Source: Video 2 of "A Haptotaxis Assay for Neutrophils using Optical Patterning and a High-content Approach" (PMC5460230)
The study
The authors use a laser to bind fluorescein-tagged formyl peptide to BSA-coated glass in graded amounts, cover it with agarose, seed human blood neutrophils in a punched well overlapping the pattern, and track cells in the space under the agarose.

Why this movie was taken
It illustrates the assay on bound gradients. Neutrophils carry the DNA dye LDS751 (grey; epifluorescence, 10x objective, one image every 5 s). The peptide itself is not visible here. Horizontal lines mark regions of maximum or minimum bound peptide; vertical arrows give gradient direction (arrowheads presumably point to higher concentration, but this is not stated). The gradient is oriented perpendicular to the radial axis of the seeding well. Coloured lines are presumably automated cell tracks; no colour code is given. Single panel, cropped to about half the original field. Clock hh:mm, 00:00 to 00:41; scale bar 100 µm.

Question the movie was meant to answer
How do neutrophils move under agarose over a surface-bound formyl peptide gradient, and does their movement or position relate to it?

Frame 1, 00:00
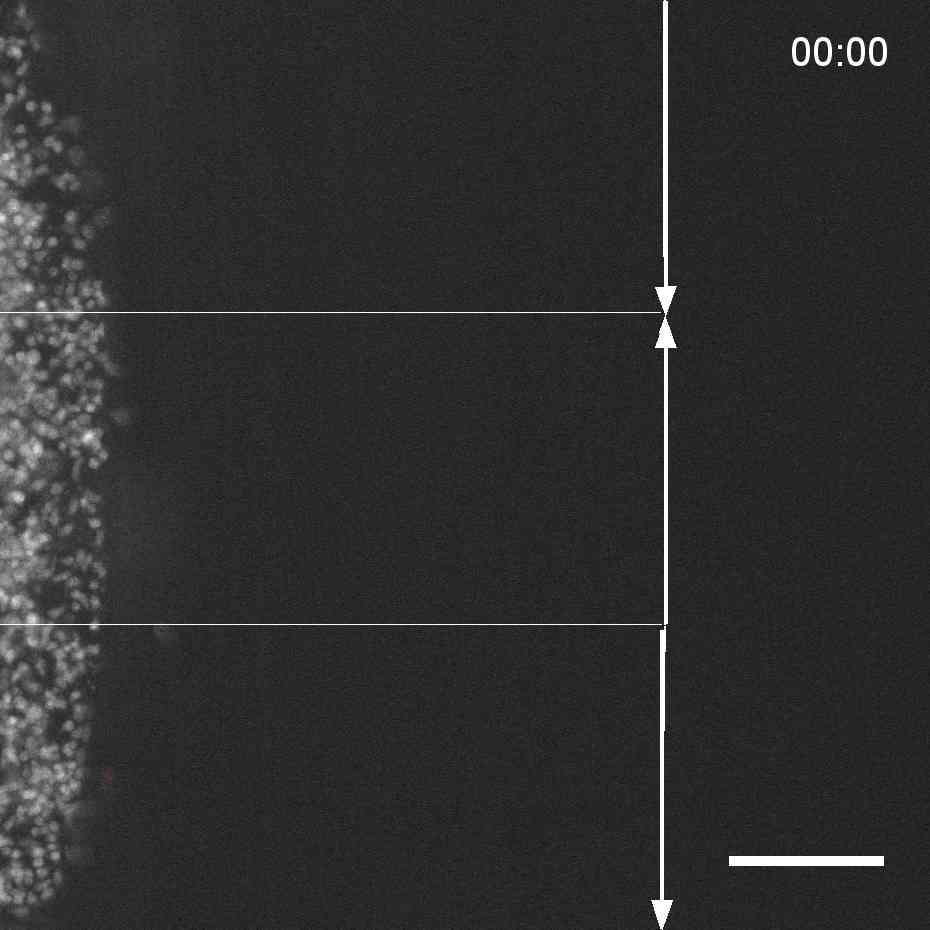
Human neutrophils are packed in the seeding well and have not yet invaded the space under the agarose. Their LDS751-stained nuclei crowd up to the well's curved edge and stop there. Beyond it lie only a few blurred nuclei, probably out of the focal plane, and the faint start of one track at the margin.

Neutrophils detect formyl peptides, a signature of bacteria and damaged mitochondria, through G-protein-coupled formyl peptide receptors. In other work, these receptors drive Rac-dependent actin assembly at the front, while RhoA and myosin contract the rear, and integrins can provide grip. Here the peptide is fixed to BSA-coated glass, so a cell squeezing beneath the agarose should meet it mainly through its underside. The nuclear dye reports position, not protrusions or receptor activity.

The geometry separates two behaviours. Spreading away from the well needs only motility and crowding, perhaps helped by secreted attractants such as LTB4, whereas the bound gradient runs across that path. If arrowheads point toward more peptide, the line where two arrows meet is a maximum and the line they leave is a minimum. Haptotaxis should therefore appear as sideways bias toward the maximum, although accumulation there could also reflect slowing or stronger adhesion. Nothing yet shows such a bias.

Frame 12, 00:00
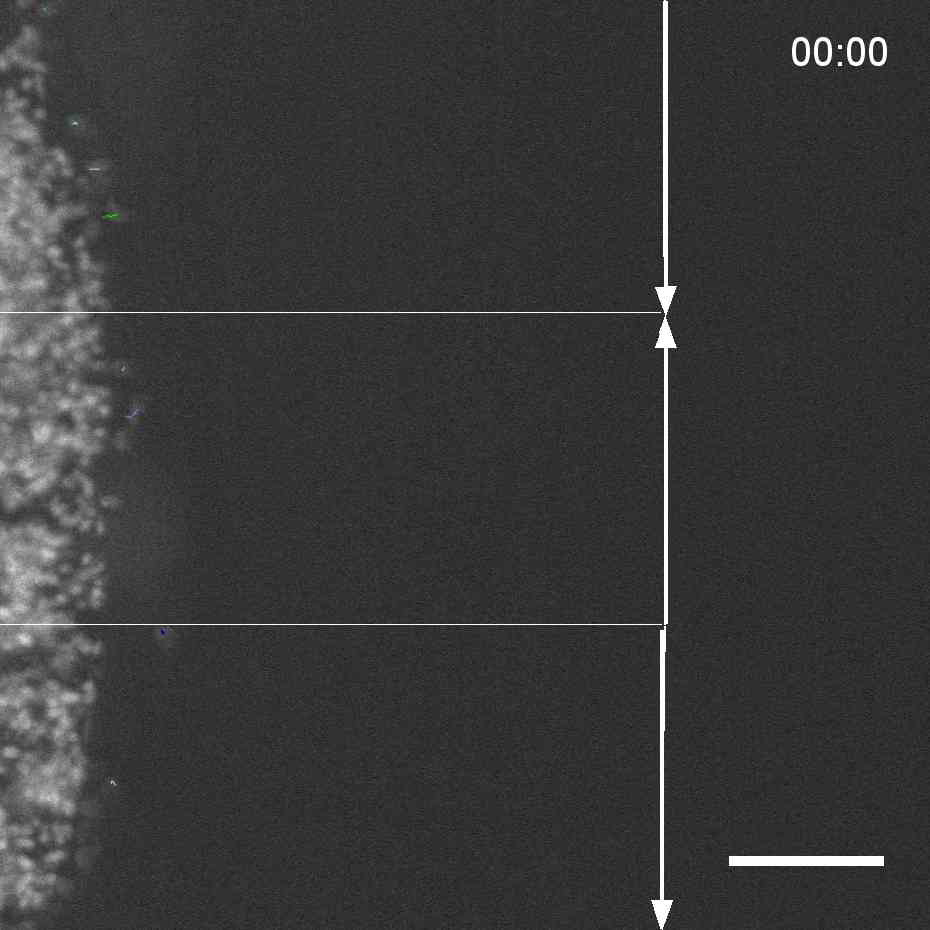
The neutrophils have not yet invaded the space under the agarose, but a few at the well margin have begun making short excursions. In under a minute, one nucleus between the two gradient lines moves roughly 10 µm outward and slightly toward the presumed maximum, and another above the upper line leaves a similar, nearly radial track. That is within the range of normal neutrophil crawling in other work. By contrast, the isolated nucleus near the presumed minimum hardly moves, so it may be resting or stuck. Steps this short cannot show haptotaxis, and these cells remain blurred, so they may not yet be touching the peptide-coated glass.

Inside the well, the cells rearrange while their outer boundary holds: gaps open and close between groups of nuclei. Settling, fluid motion, early crawling or cell-cell adhesion could each contribute. The late smearing of nuclei across the whole well is probably focus drift, not true aggregation.

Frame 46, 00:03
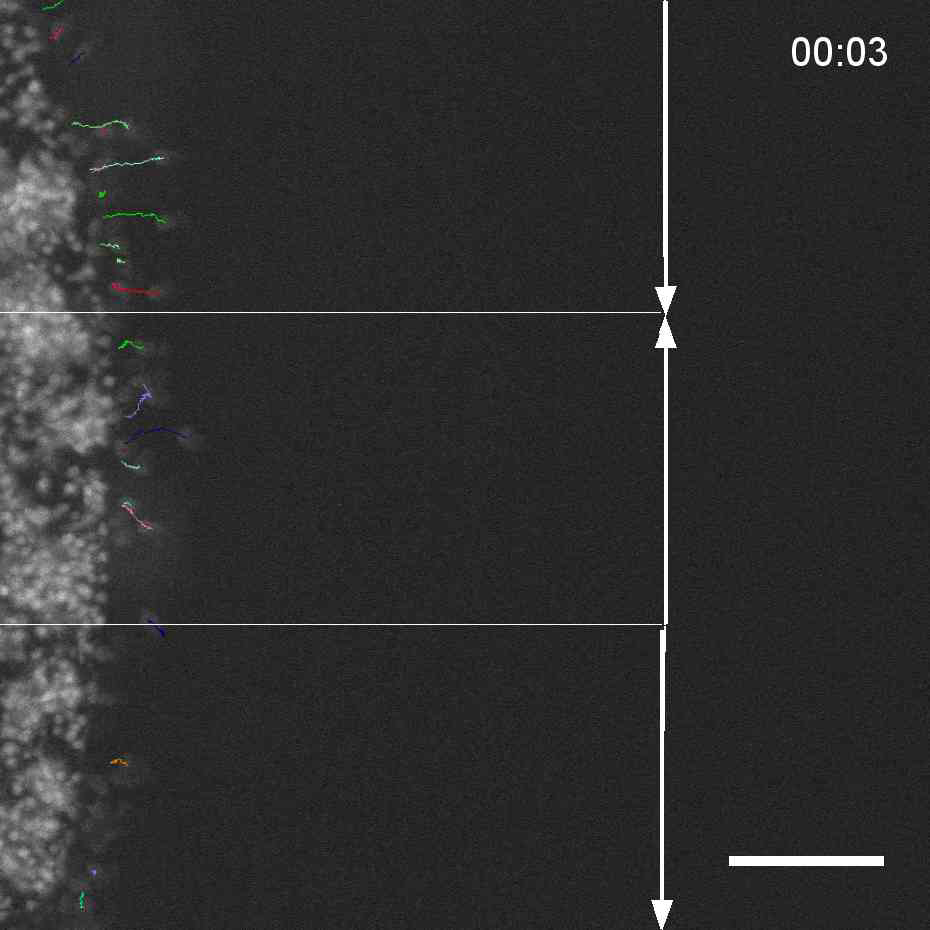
Neutrophils are now entering the space under the agarose one by one, crawling persistently. The longest track, above the presumed maximum, covers about 45-50 µm in roughly three minutes, near 15 µm/min, a typical crawling speed in other work. Such steady travel probably reflects a stable actin-rich front and contractile rear, which the nuclear dye cannot show.

Most paths run outward, across the gradient. Between the lines, one cell arcs toward the presumed maximum and then away, another climbs toward it before stalling and turning, and a third heads toward the minimum, so no consistent haptotactic bias is visible yet. More cells leave above the minimum than below it, but uneven loading or agarose sealing could explain that as readily as peptide.

The isolated nucleus I called resting or stuck was only delayed: late in the interval it moves back toward the well, crossing the minimum line. Inside the well, nuclei gather into denser patches with clearer gaps, suggesting piling or adhesion, though focus is also changing.

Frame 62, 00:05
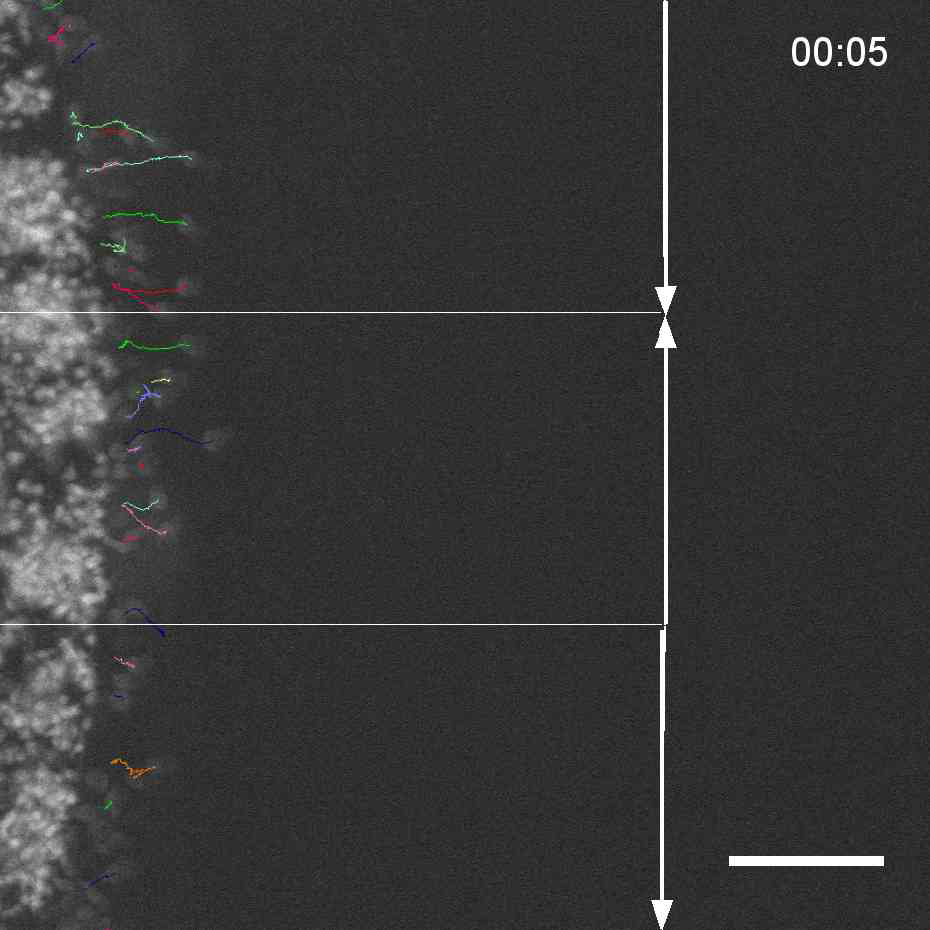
Neutrophil recruitment from the well is broadening while the leading cells keep crawling. New tracks start all along the margin, including several below the presumed minimum, so the earlier scarcity there now looks at least partly like delayed entry. A cell just below the presumed maximum advances about 30 µm in little over a minute, clearly faster than the lead cell's roughly 17 µm. One fast cell cannot show that more peptide raises speed.

Sideways steering remains mixed. Above the maximum, one newcomer slants almost to the line and an older track bends toward it, but a neighbour curves slightly away. Between the lines, one cell turns from the minimum toward the maximum, whereas the lead cell drifts back toward the minimum. Frequent front reorientation or weak gradient sensing could both explain this.

The isolated neutrophil continues back to the well's edge, so outward travel is not obligatory; local chemoattractants from the crowd could draw it back, but random turning is equally plausible.

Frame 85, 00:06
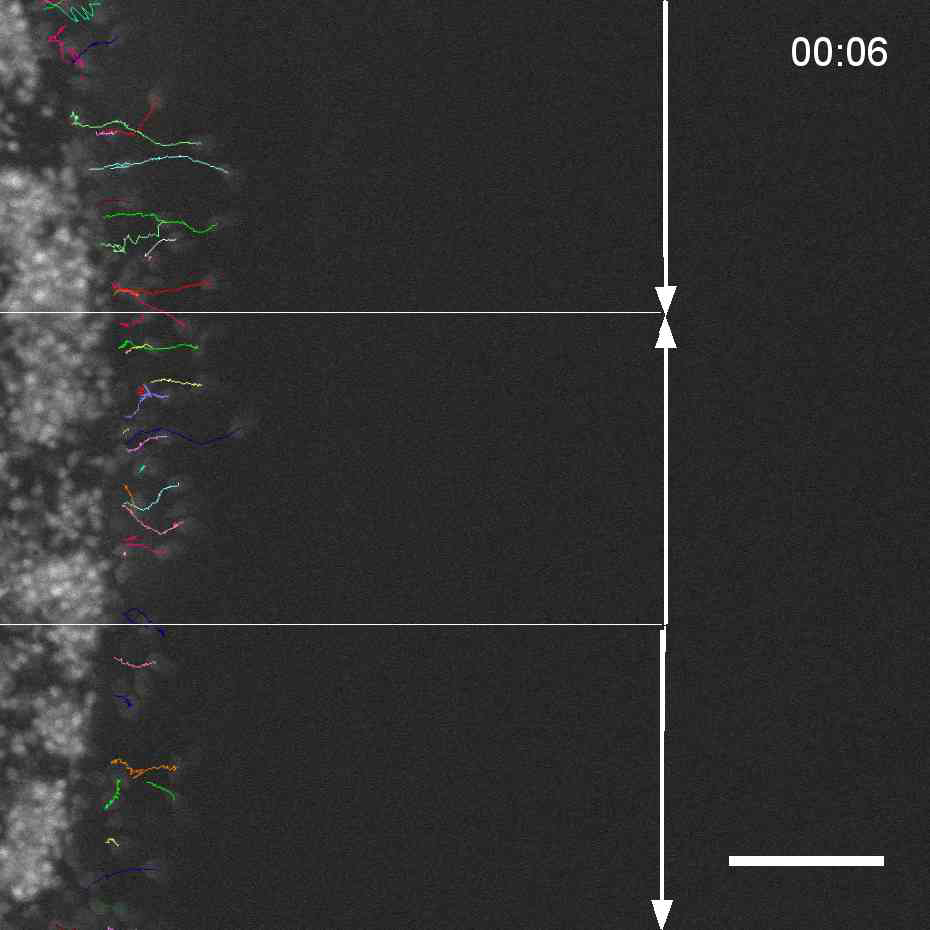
Invasion continues, but individual neutrophils sustain their motion unevenly. The fast cell just below the presumed maximum has almost stalled, adding only about 5 µm while several cells above the line gain about 25-30 µm. Its earlier speed was therefore a burst, perhaps ended by loss of polarity or stronger adhesion, neither of which the nuclear dye can show.

The newcomer that slanted toward the maximum has crossed it and continues about 10 µm beyond on the same heading. At least for this cell, the peptide peak did not act as a stop or prompt an immediate turn; persistent polarity may outweigh a local gradient cue.

Between the lines, the lead cell and two neighbours bend toward the maximum, but another heads toward the minimum. Above, one outward path curves toward the maximum while another cell turns sharply away. Steering remains mixed. One jagged path jumping onto a neighbour's is probably a tracking swap, not a turn. Entry below the minimum continues, though that front still trails.

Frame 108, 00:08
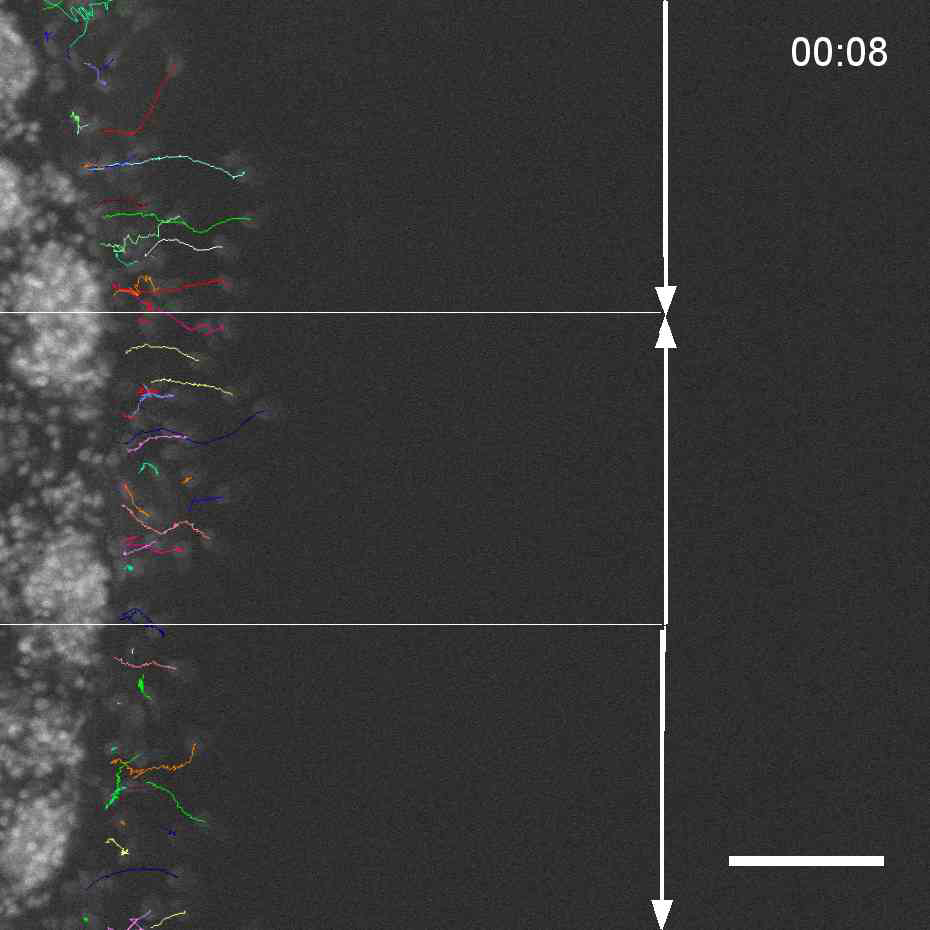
Inside the well, the neutrophils are gathering into clusters: a broad mass of nuclei contracts into a compact, rounded cluster, leaving sparser zones around it. Its sharper outline while single nuclei stay visible nearby makes true aggregation likelier than focus change alone. Integrin-mediated cell-cell adhesion and relayed LTB4 can cause this in other work, but neither is visible here. One cluster straddles the presumed maximum, yet another sits near the minimum, so bound peptide does not simply set their positions.

Under the agarose, the lead cell climbs toward the maximum, gaining about 23 µm, while two neighbours between the lines veer toward the minimum. Above the maximum, the cell that turned sharply away keeps going down the presumed gradient. Below the minimum, two nearby cells diverge, one up-gradient and one down. Persistent polarity still seems to outweigh any gradient cue. The crossing cell now appears to run beside the maximum, but its track was joined from fragments near the stalled cell, so that turn is uncertain.

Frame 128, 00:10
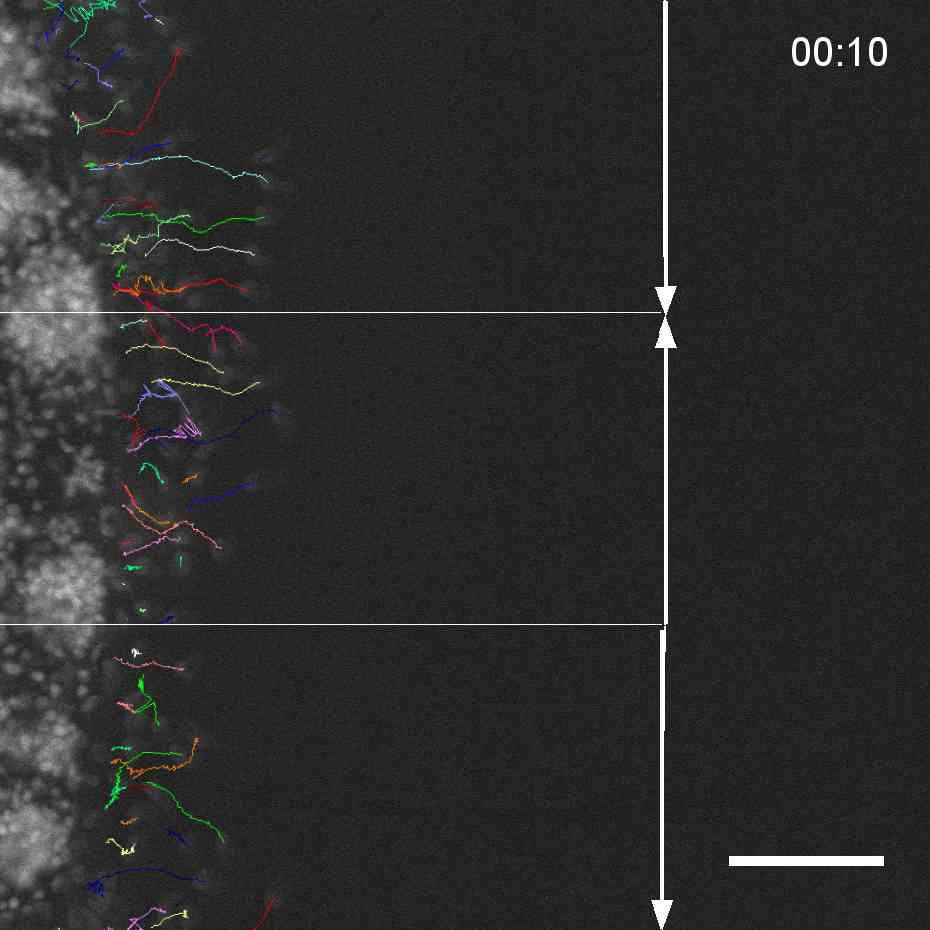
Neutrophil aggregation is spreading as invasion continues. Between the two large clusters, scattered nuclei draw into a small compact one, midway along the presumed gradient, while the existing clusters persist. Condensation at yet another peptide level fits local cell-cell adhesion or relayed signals better than positioning by bound peptide, though neither mechanism is visible.

Under the agarose, the lead cell slows abruptly to under 10 µm, while one trailing neighbour gains about 20 µm and turns toward the maximum and another gains as much still climbing toward it. Two others keep drifting toward the minimum. Above the maximum, several cells advance 10-20 µm, some bending slightly toward the line.

The crossing cell now heads away from the maximum, so my suggestion that it ran beside the line does not hold, although its track has forked near neighbours. Zigzags nearer the well are probably label swaps between close nuclei. Below the minimum, a cell entering from outside the view appears to move against the arrow. Haptotactic bias remains unconvincing.

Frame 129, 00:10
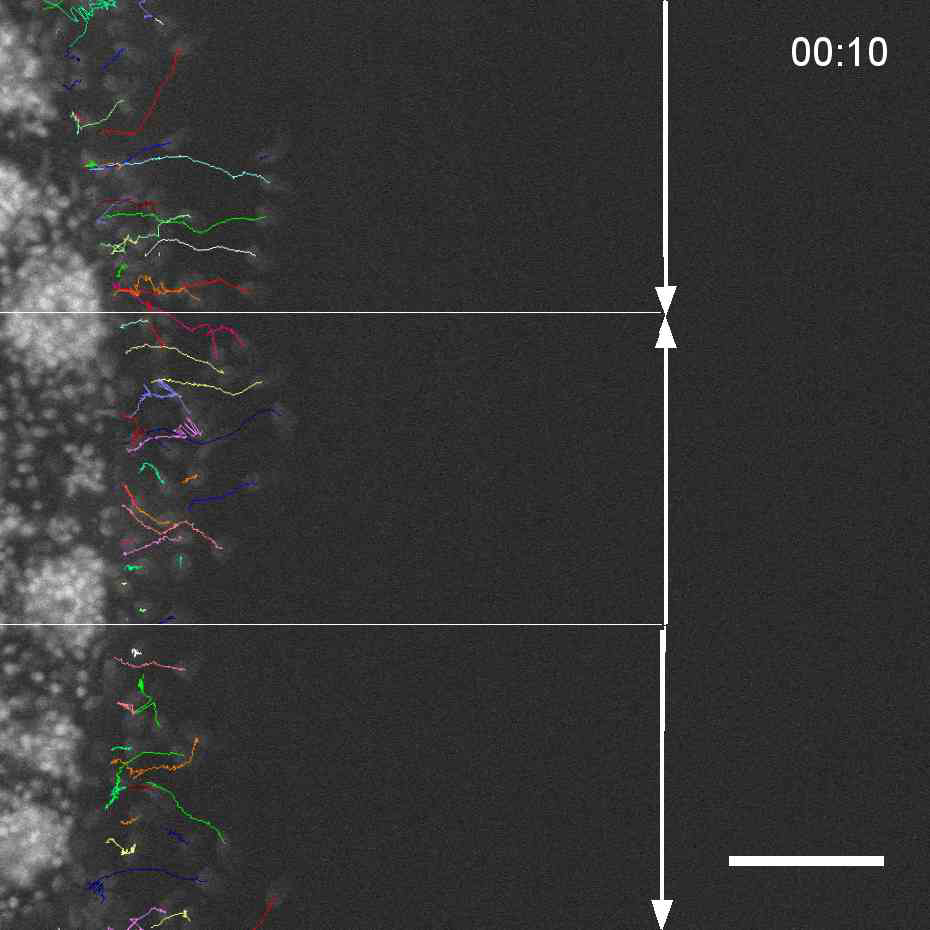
The neutrophils barely changed over what is probably only a few seconds. Most leading cells, both above the presumed maximum and between the lines, add no more than about 1-4 µm, roughly what steady crawling would give in so short a time. The front cell between the lines hardly advances, so its slowdown continues, but this is too brief to tell a pause from lost polarity.

One path just above the maximum lengthens by about 10 µm toward the line. A faint nucleus already lay near its new end while neighbouring cells moved far less, so the tracker probably joined that nucleus rather than recording a haptotactic lunge. Just below the line, one arm of the forked track extends a few micrometres away from the maximum, again without up-gradient bias.

Inside the well, the clusters keep their positions. The nuclei look brighter everywhere because the whole field brightens by about a sixth in this one step, with no gain in sharpness, so the small middle cluster has not compacted further.

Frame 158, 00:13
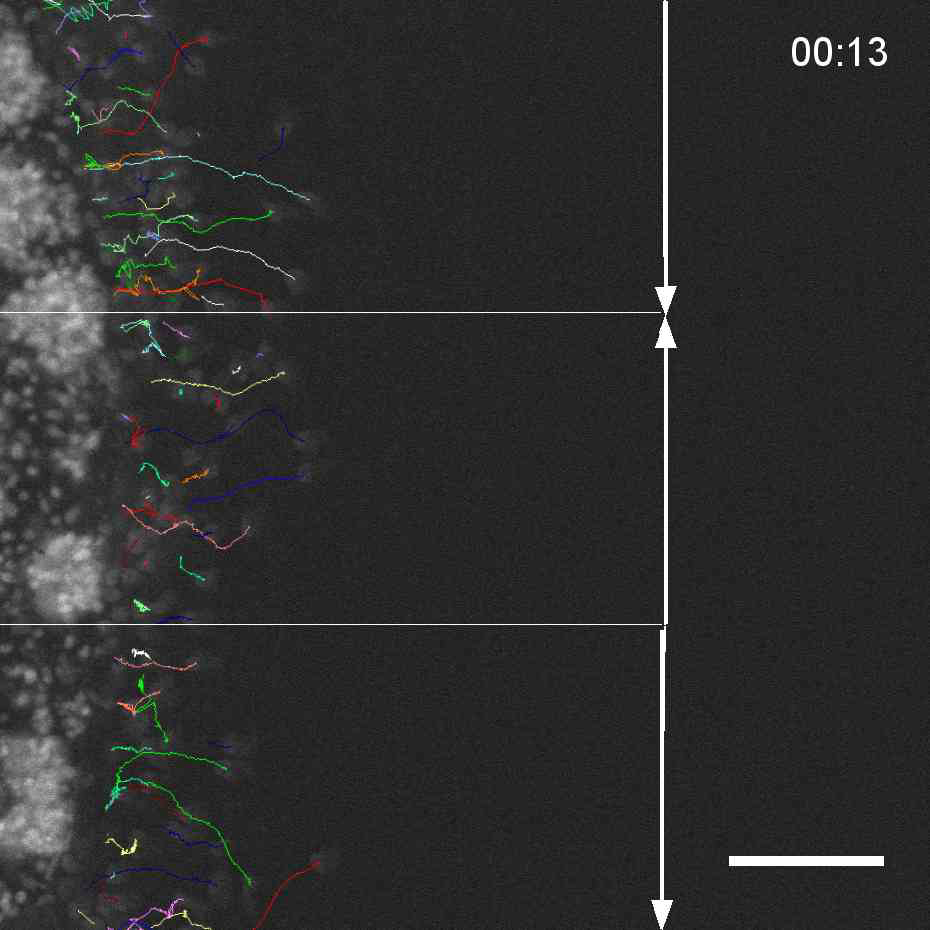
The neutrophil clusters are reorganising: the one near the presumed minimum rounds up and draws away from that line, while two neighbours below it merge into a single mass. The small middle cluster first tightens, at about 00:11-00:12, then pulls out into loose strands by the end of the interval, so its aggregation was real but short-lived. Growth by fusion and loss of a weak cluster fits competition between cell-cell adhesion or relayed attractants such as LTB4, both guesses here.

Under the agarose, the lead cell's pause preceded a turn rather than lasting arrest: it moves about 24 µm toward the minimum. Its neighbour runs about 33 µm almost straight out, and another swings toward the maximum as a third descends. Above the maximum, two leading cells gain nearly 30 µm while slanting toward it, but another climbs away. Below the minimum, two bend along the arrow, yet the fastest, near 16 µm/min, moves against it. This hints at up-gradient bias outside the middle band, with too many exceptions to establish haptotaxis. Several tracks, including the crossing cell's, end or vanish, probably because the tracker lost faint nuclei.

